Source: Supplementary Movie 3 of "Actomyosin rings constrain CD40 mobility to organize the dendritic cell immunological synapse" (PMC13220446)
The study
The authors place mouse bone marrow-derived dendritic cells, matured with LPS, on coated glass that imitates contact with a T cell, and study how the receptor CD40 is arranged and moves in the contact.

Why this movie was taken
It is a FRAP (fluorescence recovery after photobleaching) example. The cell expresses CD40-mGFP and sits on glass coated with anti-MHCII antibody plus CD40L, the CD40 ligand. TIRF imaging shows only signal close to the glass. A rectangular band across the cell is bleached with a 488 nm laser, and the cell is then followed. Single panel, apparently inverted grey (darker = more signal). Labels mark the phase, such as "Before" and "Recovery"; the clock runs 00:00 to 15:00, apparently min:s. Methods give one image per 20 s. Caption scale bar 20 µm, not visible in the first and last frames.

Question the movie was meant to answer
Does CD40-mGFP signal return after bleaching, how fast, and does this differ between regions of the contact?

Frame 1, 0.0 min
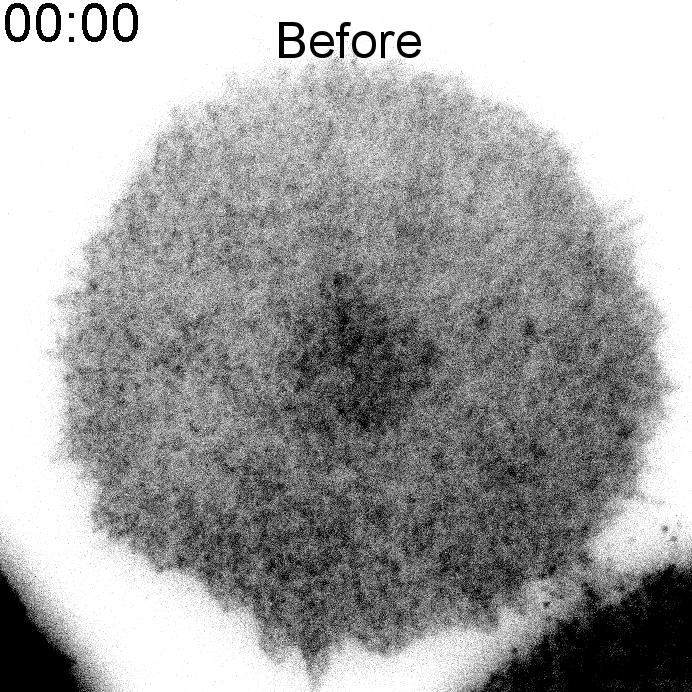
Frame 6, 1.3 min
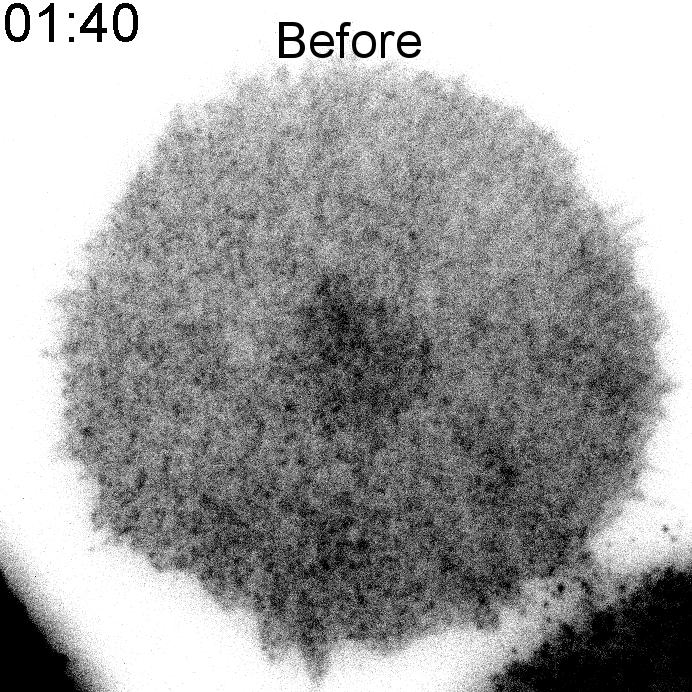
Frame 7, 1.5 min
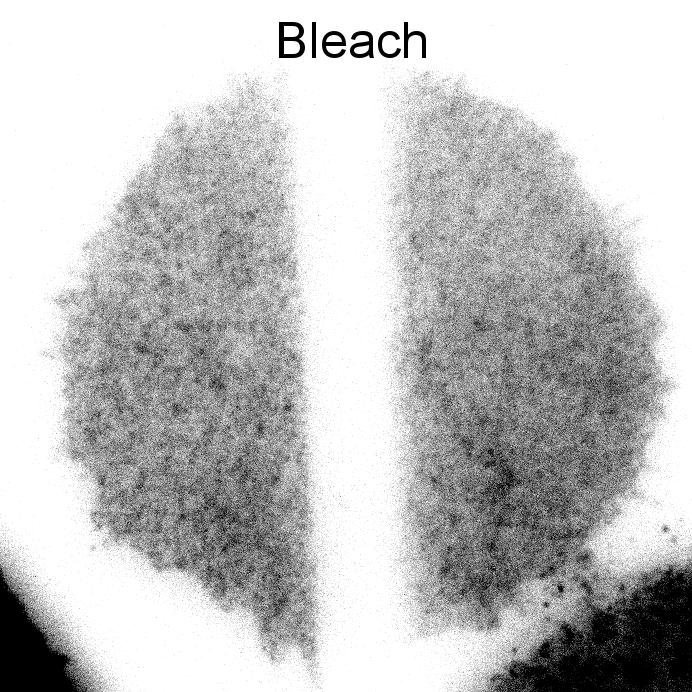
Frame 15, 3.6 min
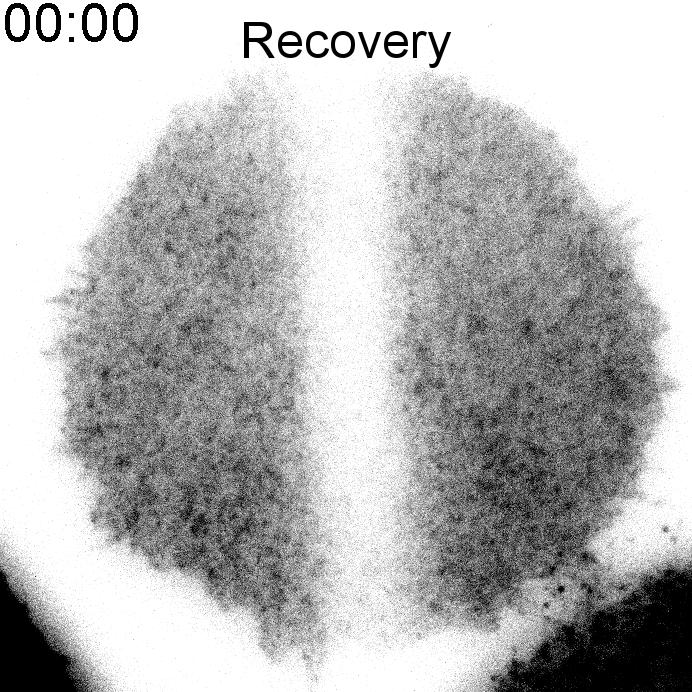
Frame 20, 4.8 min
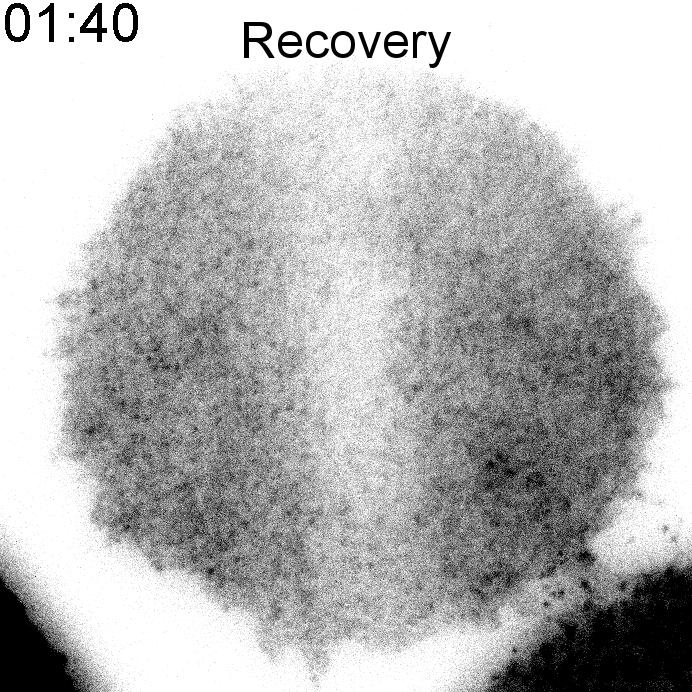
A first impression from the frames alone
The central CD40 patch does not re-form, although the CD40-rich peripheral crescent does. Seen: before bleaching there are two dense features, a compact central patch and a crescent along one side of the periphery. The band erased most of the patch and cut the crescent. By about 13:00-15:00 on the recovery clock the crescent is again nearly continuous across the former strip, but the centre has no patch and is if anything slightly pale. The patch had already softened slightly before the bleach (notes: about 1.5 to 1.4 times its surroundings). Inference: the crescent behaves as if a local template fills with mobile receptor, whereas the patch may contain CD40 that hardly exchanges (ligand-held, or in a structure just above the membrane). Alternatively the patch dispersed, on its own or through light damage. This contrast between two dense regions of one cell says more than a single mobile fraction for the whole strip.

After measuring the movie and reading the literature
Bleached central CD40 patch stays missing for 15 minutes
In the one dendritic cell filmed with a bleached central CD40 patch, signal there returns only to the level of the surrounding membrane and the dense patch is still missing after 15 minutes, which fits the low central recovery the paper already plots.

The decisive tests are missing: nobody followed the original CD40 molecules, marked the membrane in this cell, or watched an unbleached patch under the same light. Everything below rests on one bleached patch in one cell.

Before bleaching, the dendritic cell carries a compact CD40 patch at the contact centre and a broad crescent along the lower edge. The patch was about 1.4 times as bright as its flanks. Fifteen minutes after a vertical strip was bleached, the patch site stood at 0.96 of its flanks, with no peak beyond the spread elsewhere. Planting the old patch back into the late frames shows that a return of a quarter or more would have stood out; a tenth would not. The observation is real, except that 'slightly pale' is not supported.

The contrast with the crescent is less telling than it looks. The crescent runs beyond both strip edges, so labelled receptor borders the gap, and it sits at a strip end. Both ends recover quickly, including the patch-free top, and in the cell without CD40L the middle is also slower. No template is needed.

What position does not explain is the missing surplus. Strip areas just above and below recover to 0.86 of their former flank-corrected level, the patch only to 0.66. Ordinary-density CD40 returns there; only the surplus does not. The best reading, inferred, is a surplus that exchanges slowly. If the patch persisted, exchange within 20 min fits poorly in six of six model variants, but longer times cannot be told apart.

The main rival remains open: the patch was dissolving. It was already fading before the bleach, and at that pace would vanish in about 14 to 18 min. An unbleached patch in one other cell lasted from 16 to 30 min, which weakens but does not exclude dispersal here. Also against a lasting failure, signal at the patch was still rising faster than beside it at the end.

The paper reports the result. Fig. 3A-B show this very cell, with measuring regions on patch and crescent, and Fig. 3E-G give 66% central and 80% peripheral recovery with CD40L, reversed without it. With similar regions I get 64% and 80%, though another control region gives 73% and 91%. The nearest known work is therefore the source itself. What is left is a refinement from one cell: separating base from surplus, the fade before bleaching, and the unfinished rise.

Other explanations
1. The patch dispersed by itself or from light (about 33%). For: the pre-bleach fade, if continued, reaches zero in about 14 to 18 min (extrapolated from six frames). Against: Movie 1 patch persists, but in another cell under other illumination. Not excluded.
2. Centre lifted from the glass (under 5%). Against: base signal returns to flank level. No membrane marker in this cell, so not directly tested.
3. Position in the strip: explains slower recovery in the middle (2 of 2 bleached cells), not the missing excess, since neighbouring rows reach 0.86 and the patch 0.66.
4. Recording too short, patch starting to re-form (about 20%, compatible with the main explanation). For: steeper late slope at the patch. Against: late ratio within the spread; but a 10% return would be invisible.
5. Display scaling or saturation (under 5%). The order survives offsets; pre-bleach saturation would hide excess, not create it.

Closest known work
Nearest: PMC13220446 (source, opened in part): same cell, same centre/periphery comparison. Left as new: only the separation of base from excess, the pre-bleach fade and the steeper late slope, in one cell.
PMC2593776 (opened): TCR FRAP on T cells; raised calcium slows TCR via actin, mobile fraction near 1, fitted by binding to an immobile partner. Different receptor, no central patch.
PMC9221696 (opened): Fas, a related receptor, clusters on fluid but not on immobile FasL surfaces; no FRAP text found.
PMC5404712 (opened): actin FRAP in dendritic cell synapses; actin, not receptor.
PMC4923147 (opened): TCR microcluster review; search words gave no match.
PMC4332244 (ICAM-1 mobility in dendritic cells) could not be opened.

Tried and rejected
- 'Centre is if anything pale': not beyond the spread of other sites; the area just below is paler (0.87).
- Crescent as a template: fast-recovering end with labelled crescent on both sides.
- Unbleached patch remnant as internal control: none usable.
- Saturation, offset, contact area, copied frames: do not explain it.
- A precise exchange time: not obtainable; 40 min, 80 min and no exchange are nearly alike, with residual misfit.

